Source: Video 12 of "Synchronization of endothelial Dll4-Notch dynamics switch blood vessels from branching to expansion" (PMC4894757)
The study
The authors follow expression of the Notch ligand Dll4 in endothelial cells, under different Vegfa levels and Dll4 gene doses, and relate it to how vessel sprouts form.

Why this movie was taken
It is an additional time-lapse example of a vascular sprout from a mouse embryonic stem cell-derived embryoid body in collagen I gel. The cells are the 7Dll4-dVenus line (multiple extra copies of a Dll4-dVenus transgene) in normal Vegf (50 ng/ml). dVenus is a short-lived fluorescent reporter (half-life about 15 min) of Dll4 expression, shown as an intensity heatmap. It is live confocal imaging, with z-stacks of 40-60 slices every 30 min. The grey sphere is a tracking spot, which the paper places at the sprout tip; the coloured line is probably its track. The first and last frames both read time zero, one without and one with the sphere, so the sequence probably replays with tracking added; this is inferred. Total duration is not stated. Scale bar 20 µm.

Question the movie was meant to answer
How does Dll4 reporter signal vary over time and between parts of the sprout, and how does the sprout tip move?

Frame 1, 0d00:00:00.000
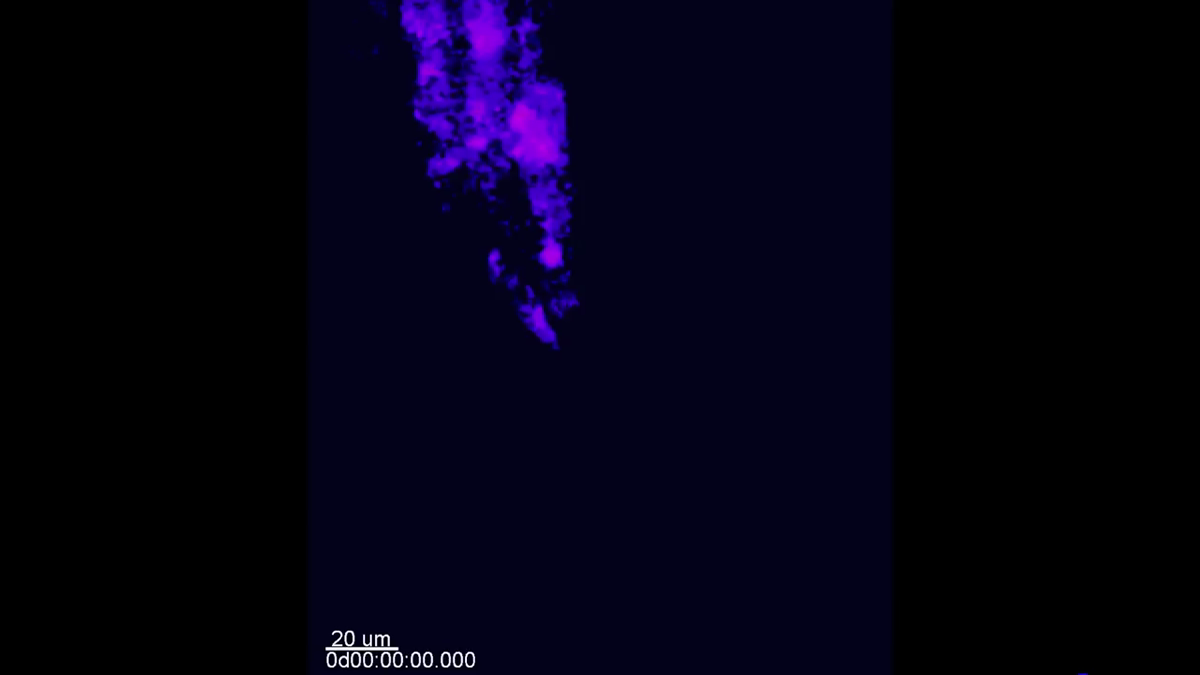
This is a blood vessel sprout growing from an embryoid body into collagen, a cord of endothelial cells led by a tip cell with stalk cells behind. In sprouting vessels generally, Vegfa signalling through Vegfr2 raises Dll4. Dll4 then activates Notch on neighbours, which lowers their Vegf responsiveness and their own Dll4, so touching cells can settle into high and low states. These cells compete and exchange places, so the pattern need not stay fixed. Extra Dll4-dVenus transgene copies raise the Dll4 gene dose here, and the movie asks how expression then varies along the sprout and over time as the tip moves. Because dVenus lasts only about 15 minutes, its level follows recent expression, although sampling every 30 minutes will miss faster changes.

At the start, the sprout already reaches nearly 100 µm into view, and its cells express the reporter unevenly. The strongest large patch, about the size of a cell body, lies some 55–60 µm behind the leading end, while the front carries only small, mostly weaker patches. So Dll4 expression is not simply highest at the tip. The dark gaps near the front are probably low-expressing cells or thin cell parts, since only reporter is visible, not cell outlines.

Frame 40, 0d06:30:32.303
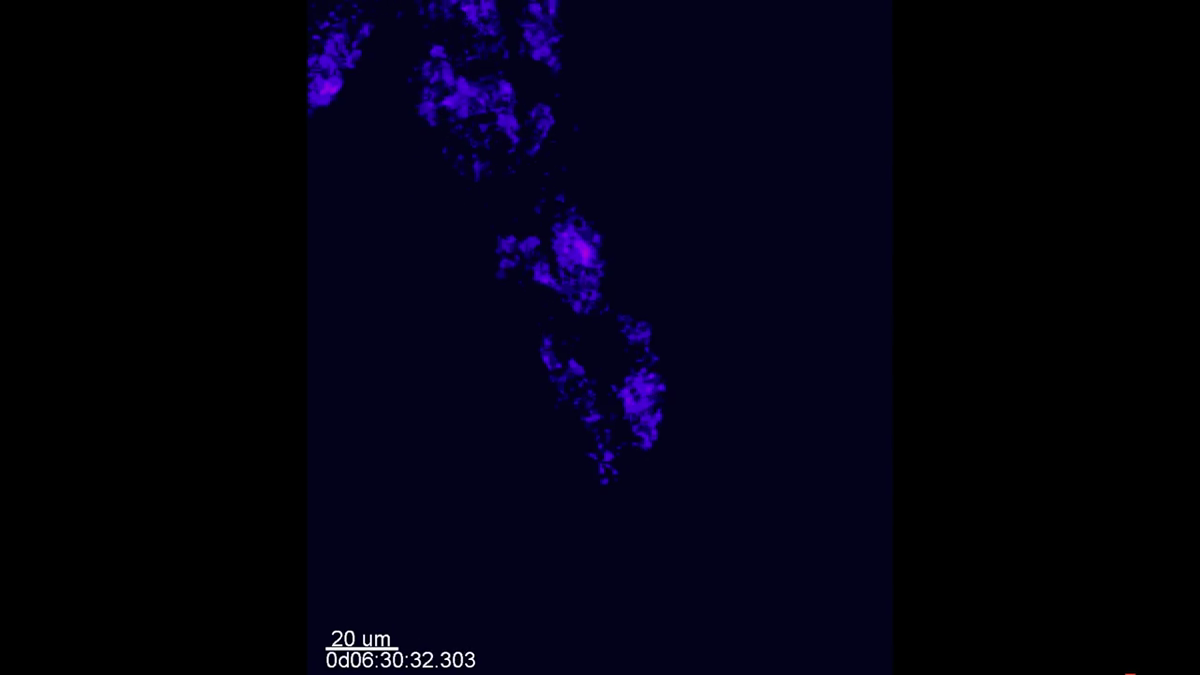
The sprout invades the collagen unevenly while Dll4 expression is redistributed among its cells. The leading reporter signal ends about 37 µm farther forward, but not steadily: a thin process extends about 22 µm in the first hour, is back almost at its start by 1.5 hours, advances again from 2.5 until about four, then largely stalls. This suggests a tip cell probing the matrix, although a drop in Dll4 there would also shorten the visible process.

The strongly expressing patch behind the tip elongates and moves forward during the first two hours, separating from the weaker stalk group, then fades. From three to four hours a second expressing strand emerges beside the leading one. It draws level with the leader by 4.5 hours, and its end meets or overlaps the leader's at five. It now forms a stronger patch about 10 µm behind the foremost signal, while the original strand has faded. This is probably a second cell, or a branch of one, sharing or contesting the front.

Signal also falls across the stalk, to roughly a quarter of its starting total by five hours. Because dVenus turns over quickly, recent Dll4 expression has probably dropped, perhaps through Notch feedback, though bleaching, focal drift or cells leaving the view could contribute.

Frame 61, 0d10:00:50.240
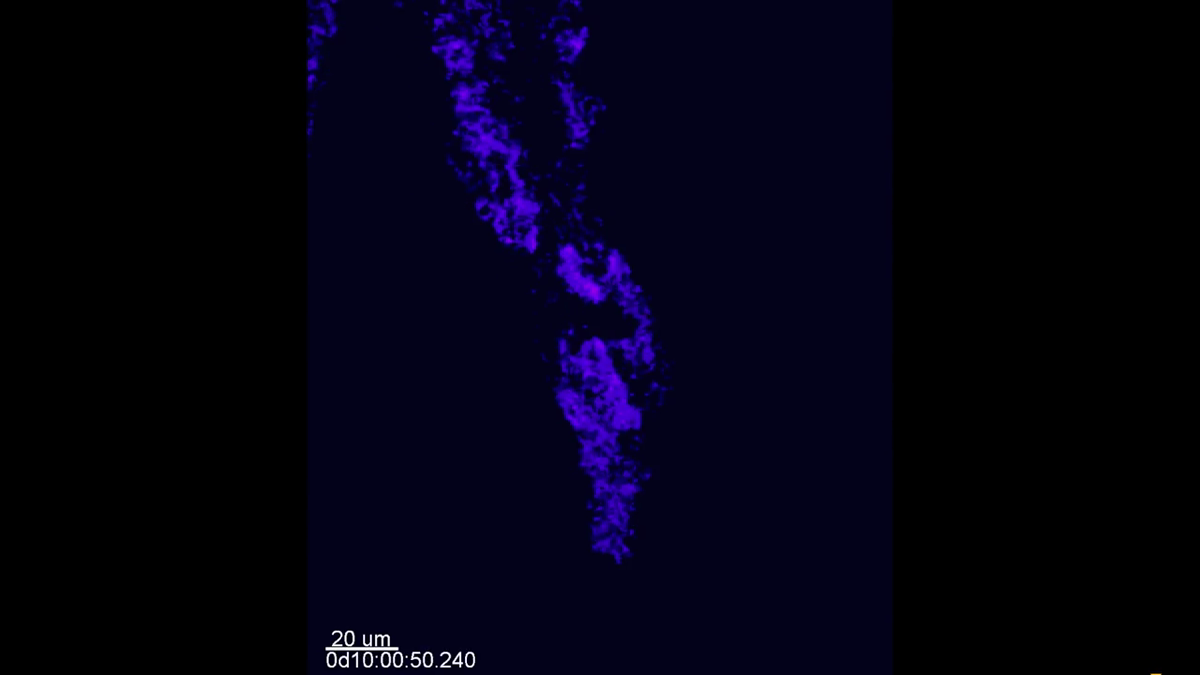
The sprout starts advancing again after a pause, and Dll4 expression recovers in the leading strand as it does so. The foremost signal holds its position until about eight hours, moves roughly 10 µm by 8.5 hours, pauses, then gains another 8–10 µm by ten. The strand that was already in front is faint at first, then fills with reporter as it advances. Because dVenus is short-lived, this probably reflects renewed Dll4 production, though cell material moving into the strand could add to it.

The rival strand comes nearly level again at 7.5 hours, then falls back and thins to a weak strip. Its cell probably lost the front or merged with the leader; without membrane outlines these look alike.

Behind them, the strong mid-sprout patch creeps about 10 µm forward and dims only slightly after 8.5 hours, so its cell keeps making Dll4 while following slowly. Stalk signal extends forward and narrows the gap, probably as follower cells migrate. The recovery at the front argues against bleaching alone for the earlier dimming.

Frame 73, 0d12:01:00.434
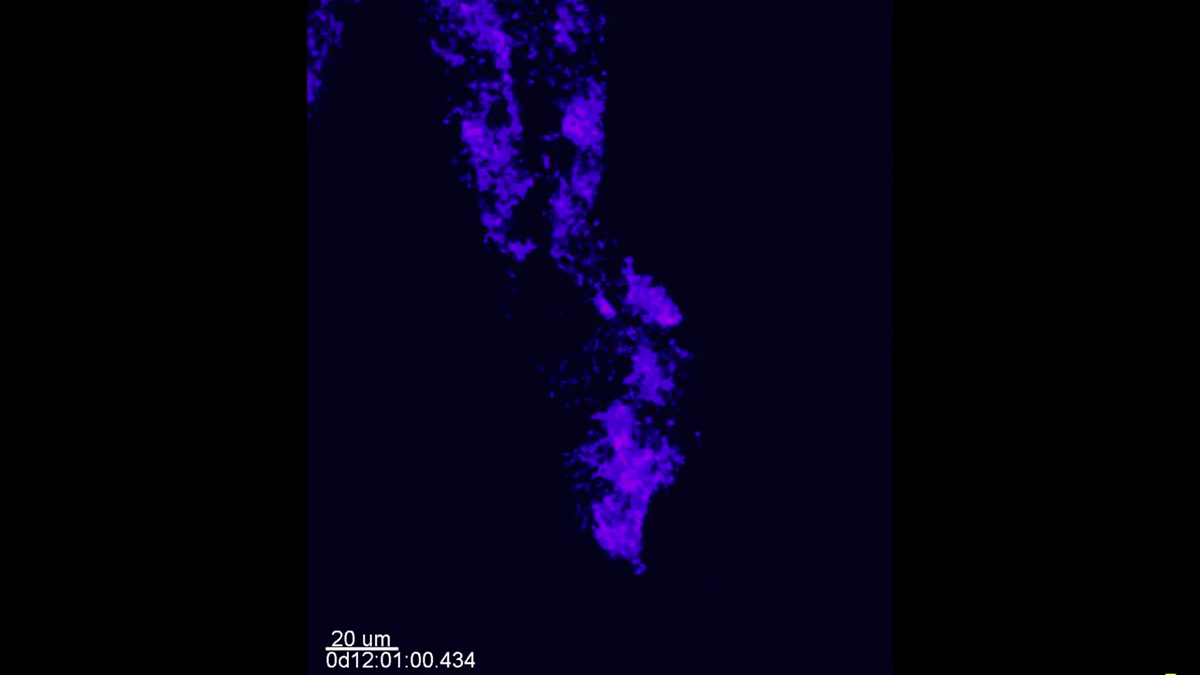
The leading cell now gathers itself rather than gaining ground, and its Dll4 signal strengthens as it does so. Its front advances about 6–7 µm by 10.5 hours, withdraws about 12 µm by 11, then recovers to end only 3 µm or so ahead. Meanwhile, the rear of its reporter shifts roughly 20 µm forward by 11 hours, so a tapered strand about 60 µm long becomes a compact, brighter mass, then lengthens again by 12. This probably reflects the cell body being pulled into its leading process. Compaction concentrates dVenus, so the brightening need not all be new Dll4 production.

Behind it, the mid-sprout patch divides, rejoins and divides again, and its outer part has moved forward by 12 hours. Another patch consolidates between it and the leader, probably a separate follower cell. In the stalk, the previously weak strand brightens and reaches forward while its neighbour's front stays nearly still. Dll4 expression thus rises in some stalk cells too, without becoming exclusive to the tip.

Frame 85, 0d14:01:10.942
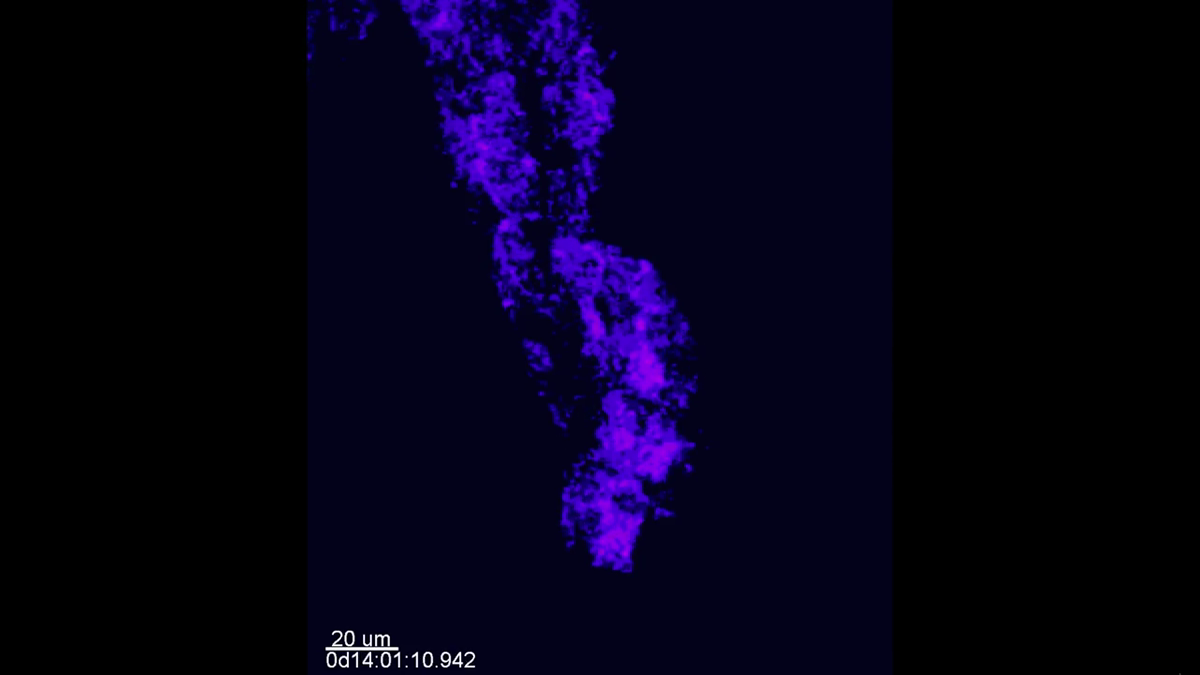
The front of the sprout pauses while the cells behind catch up. The foremost reporter signal ends within about 2–3 µm of where it was two hours ago, though the leader still changes shape behind that edge.

The stalk strand nearest the mid-sprout patch separates into two between 12.5 and 13 hours. Its forward part advances roughly 15–20 µm by 13.5 hours and meets the patch, while the rear part lags. This is probably a follower cell pulling away from the one behind it. By 14 hours expression is nearly continuous from there to the leader. The neighbouring strand also lengthens after 13 hours, sending a thin, broken trail of reporter alongside the gap, perhaps a process or a low-expressing cell becoming visible.

Because dVenus is short-lived, this filling-in means cells along the sprout are still making Dll4, whether they moved there or switched it up. Neighbours now look more alike than settled high/low Notch states would predict, though overlapping cells could blur real differences.

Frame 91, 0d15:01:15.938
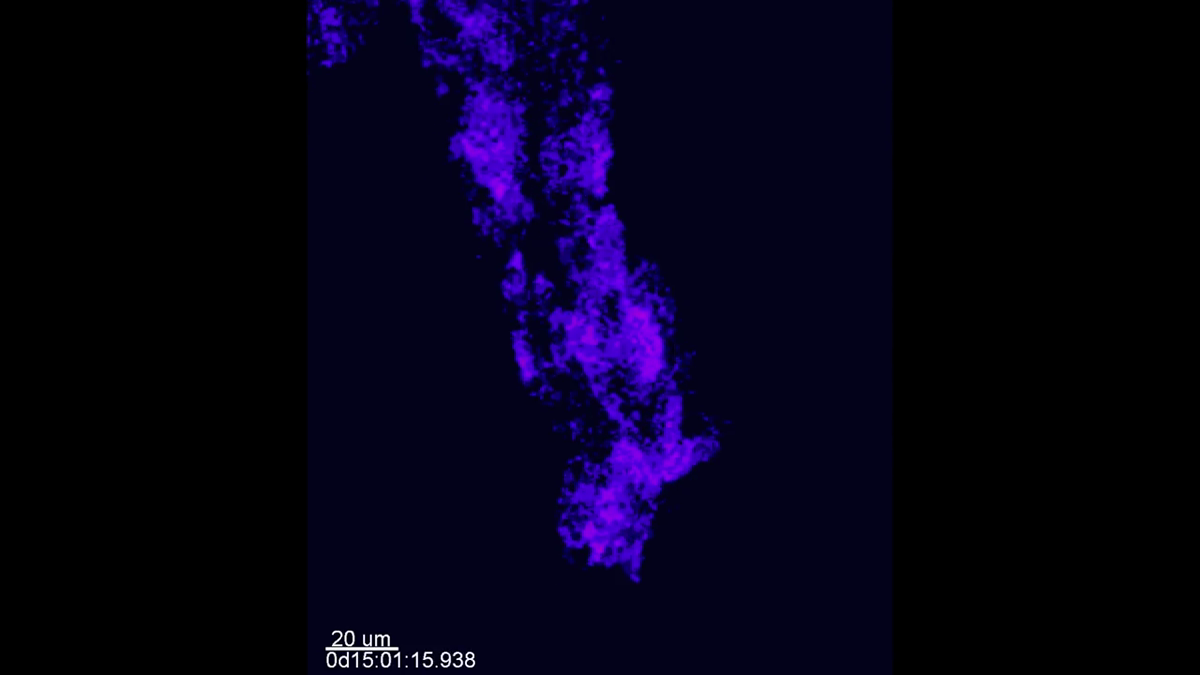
The leading cell still holds its front but now reaches sideways, as if probing the collagen for a new direction. In the last half hour its rear flank sends out a blunt lateral process, roughly 15 µm long, while the foremost signal gains only about 3 µm, through a thin spike. The process could instead belong to the cell just behind, whose reporter joins it there.

That follower does not close up on the leader. Its brightest region shifts about 8 µm back and its signal broadens toward the neighbouring strand, leaving two narrow links to the leader. The nearly continuous expression at 14 hours was therefore temporary, probably because overlapping cells slid apart or changed shape.

In the stalk, the lagging cell's strongest signal moves about 15 µm forward, mostly after 14.5 hours, while the adjacent strand barely moves. The broken trail ahead of that strand persists and brightens locally, making a real Dll4-expressing process or cell more likely. The leader and followers keep similar reporter levels, still without a clear high/low pattern.

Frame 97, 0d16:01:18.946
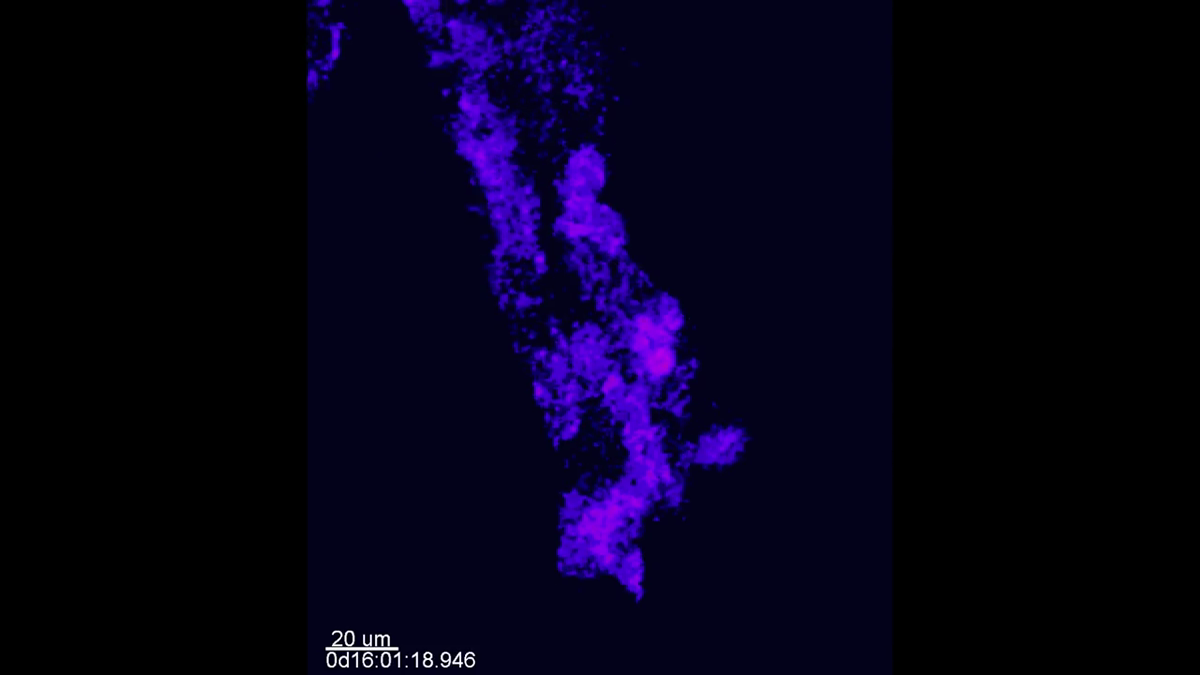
The sprout moves forward mainly by its followers closing up, while Dll4 expression stays distributed along it. The leader's forward spike gains about 5 µm. Its lateral reach loses signal at the base by 15.5 hours, leaving a patch that moves about 8 µm outward. This is probably a process with a thin stem, though a separate expressing cell is possible.

Behind the leader, the outer follower brightens and compacts, while signal on its inner side extends forward and, by 16 hours, forms a broad bridge to the leader. The contact lost earlier is thus regained, probably as cells slide past one another.

In the stalk, the lagging cell's rear moves about 16 µm forward as its signal joins the strand ahead. The adjacent strand narrows and lengthens by a similar amount, mostly after 15.5 hours. The broken trail shifts forward and merges beside the follower, favouring a moving cell or process. The follower now exceeds the leader in reporter level, so peak Dll4 again lies behind the tip.

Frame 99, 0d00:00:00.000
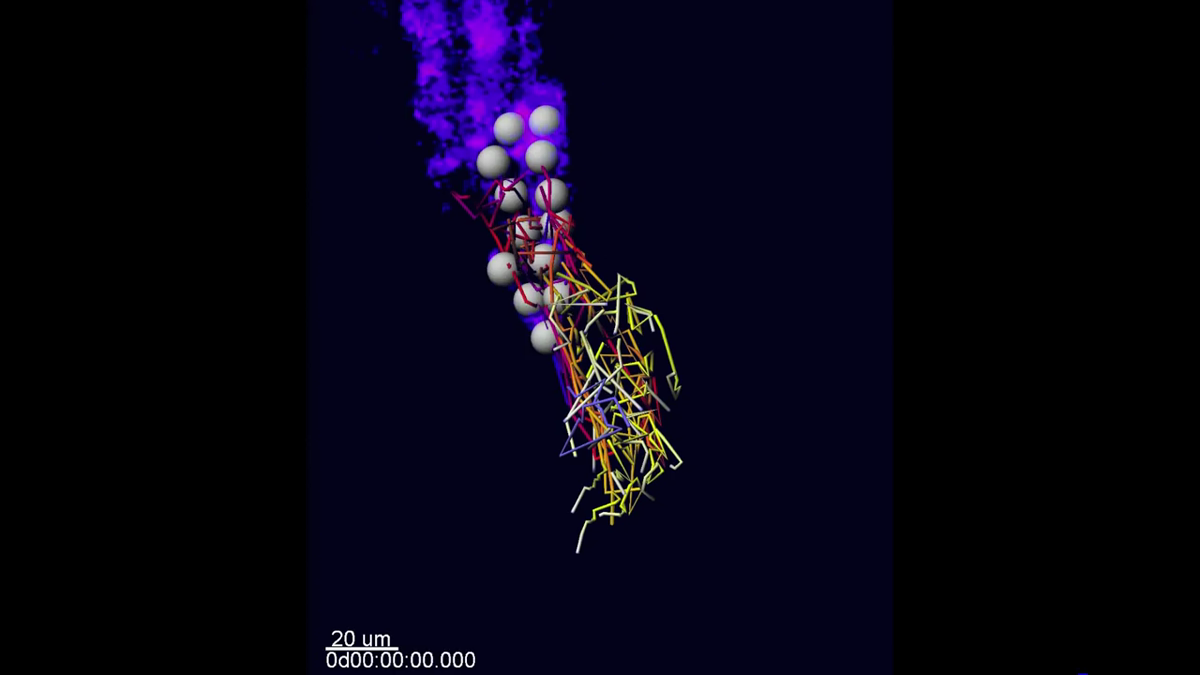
The sequence returns to its start, so the jump from 16 hours to zero is not the sprout retracting or Dll4 recovering: the reporter pattern is the opening one, now with tracking added. About a dozen spheres mark the front 60 µm or so of the sprout, not just its tip as the background suggests. They do not outline cells, so each need not be one cell.

The tracks reach roughly 60 µm beyond the foremost sphere, while the leading reporter signal itself advanced about 70 µm, which supports net invasion of the collagen. The paths are crowded and zigzag, with reversals and sideways steps, and they fan out toward the front. This fits a sprout whose followers move up, slide past one another and contest the lead, rather than one tip cell pulling a fixed file. Some abrupt steps are probably spots reassigned between changing dVenus patches across 30-minute intervals, so the tracks alone cannot prove cell exchange.

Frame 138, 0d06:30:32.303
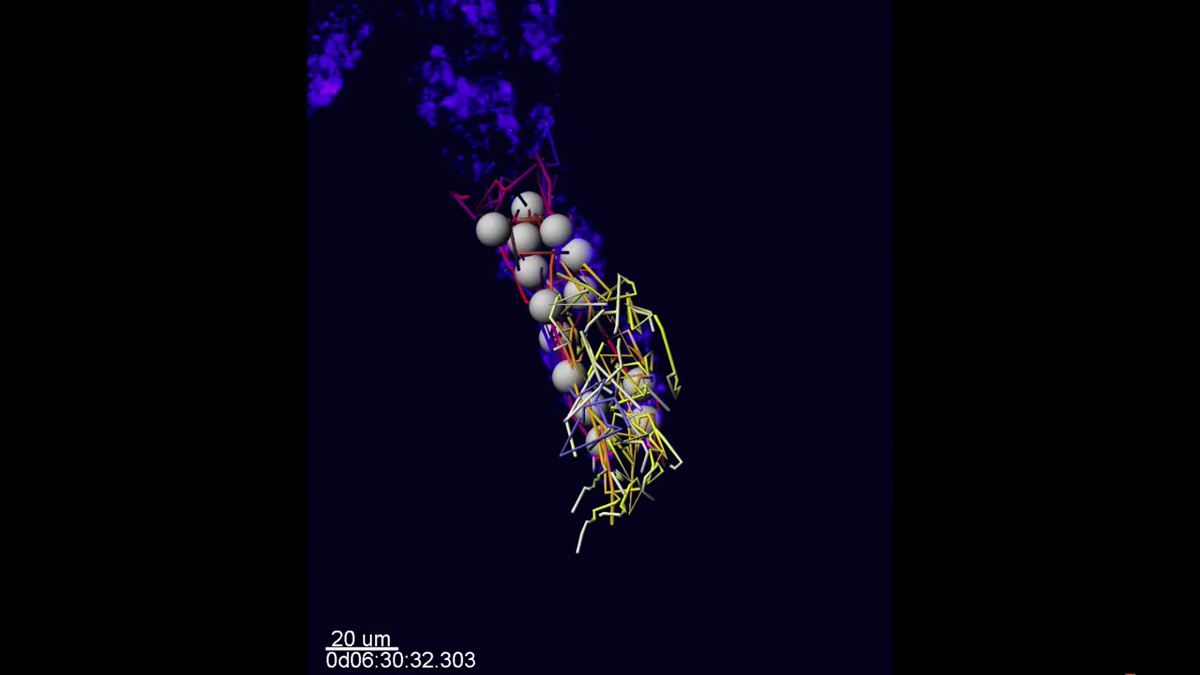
The replay covers the same six and a half hours, and its spheres show a sprout that lengthens unevenly as material further back also moves up. The foremost sphere gains about 20 µm in the first hour, loses nearly all of it by two, regains it by three, moves another 10 µm or so by four, then stalls. The rearmost spheres also end roughly 20–25 µm farther forward.

Until three hours the leading spheres form nearly a single file; by four, others mark the rival strand. Their spacing of about 10 µm is short for elongated endothelial cells, so one cell probably carries several spots, and the early reversal may be loss of Dll4 signal in a process rather than a cell turning back.

Beside the dimming stalk, a separate Dll4-expressing group appears after about two hours and is brighter by 6.5. These cells moved into view or raised expression, which argues against bleaching as the sole cause of stalk dimming.

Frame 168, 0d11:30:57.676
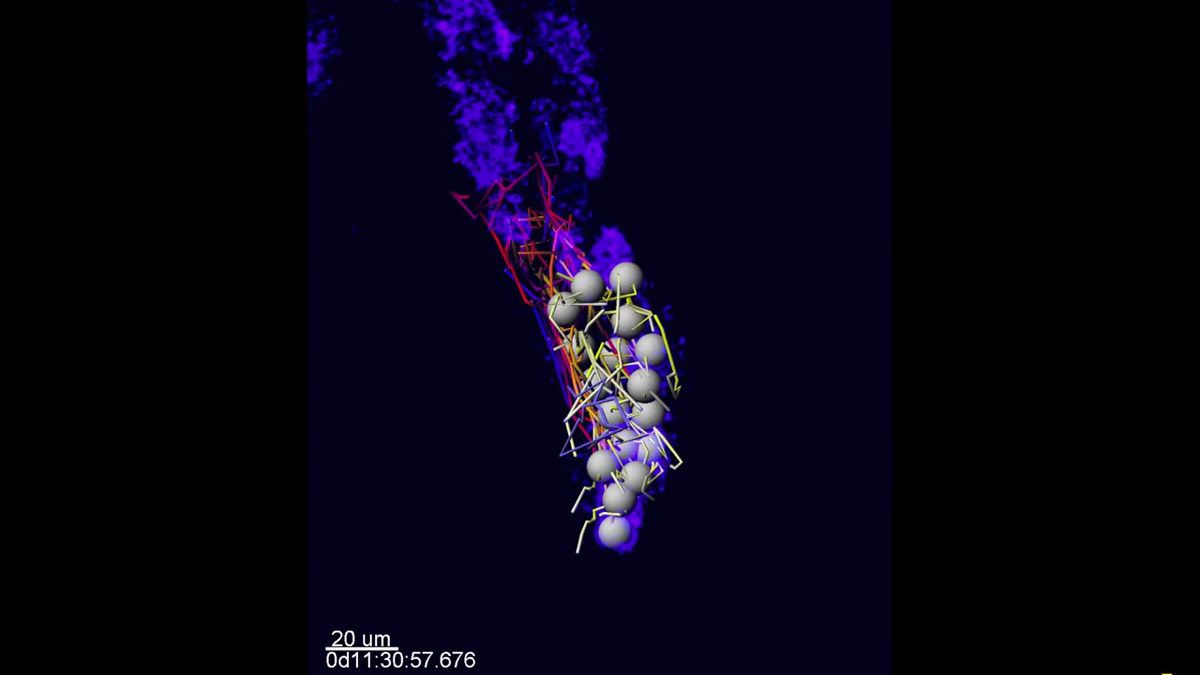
The front of the sprout moves as a group here, with followers keeping pace with the leader after an initial step by the front alone. The foremost sphere moves about 8–9 µm forward between 7 and 7.5 hours while the rearmost ones barely move; from 8 to 10.5 hours both then gain about 20–24 µm. The marked stretch ends at roughly 70 µm, only slightly longer than at seven hours, which argues against a tip cell simply stretching away. By 11.5 hours the foremost sphere is about 7 µm back, but leading reporter extends beyond it, so part of this probably reflects a spot recentring as the leader compacts. The first step may be recentring too, since the foremost reporter hardly moved then.

The stalk does not empty as the marked group leaves. From 9 hours its reporter extends into the vacated region, where it carries no spheres, so the tracks miss some followers. The neighbouring stalk strand and a patch just behind the rear spheres brighten after about 10.5 hours, while the separate group beside the stalk shrinks to a weak remnant. Because dVenus is short-lived, Dll4 expression has probably risen in the advancing stalk cells, though cells moving into view could contribute.

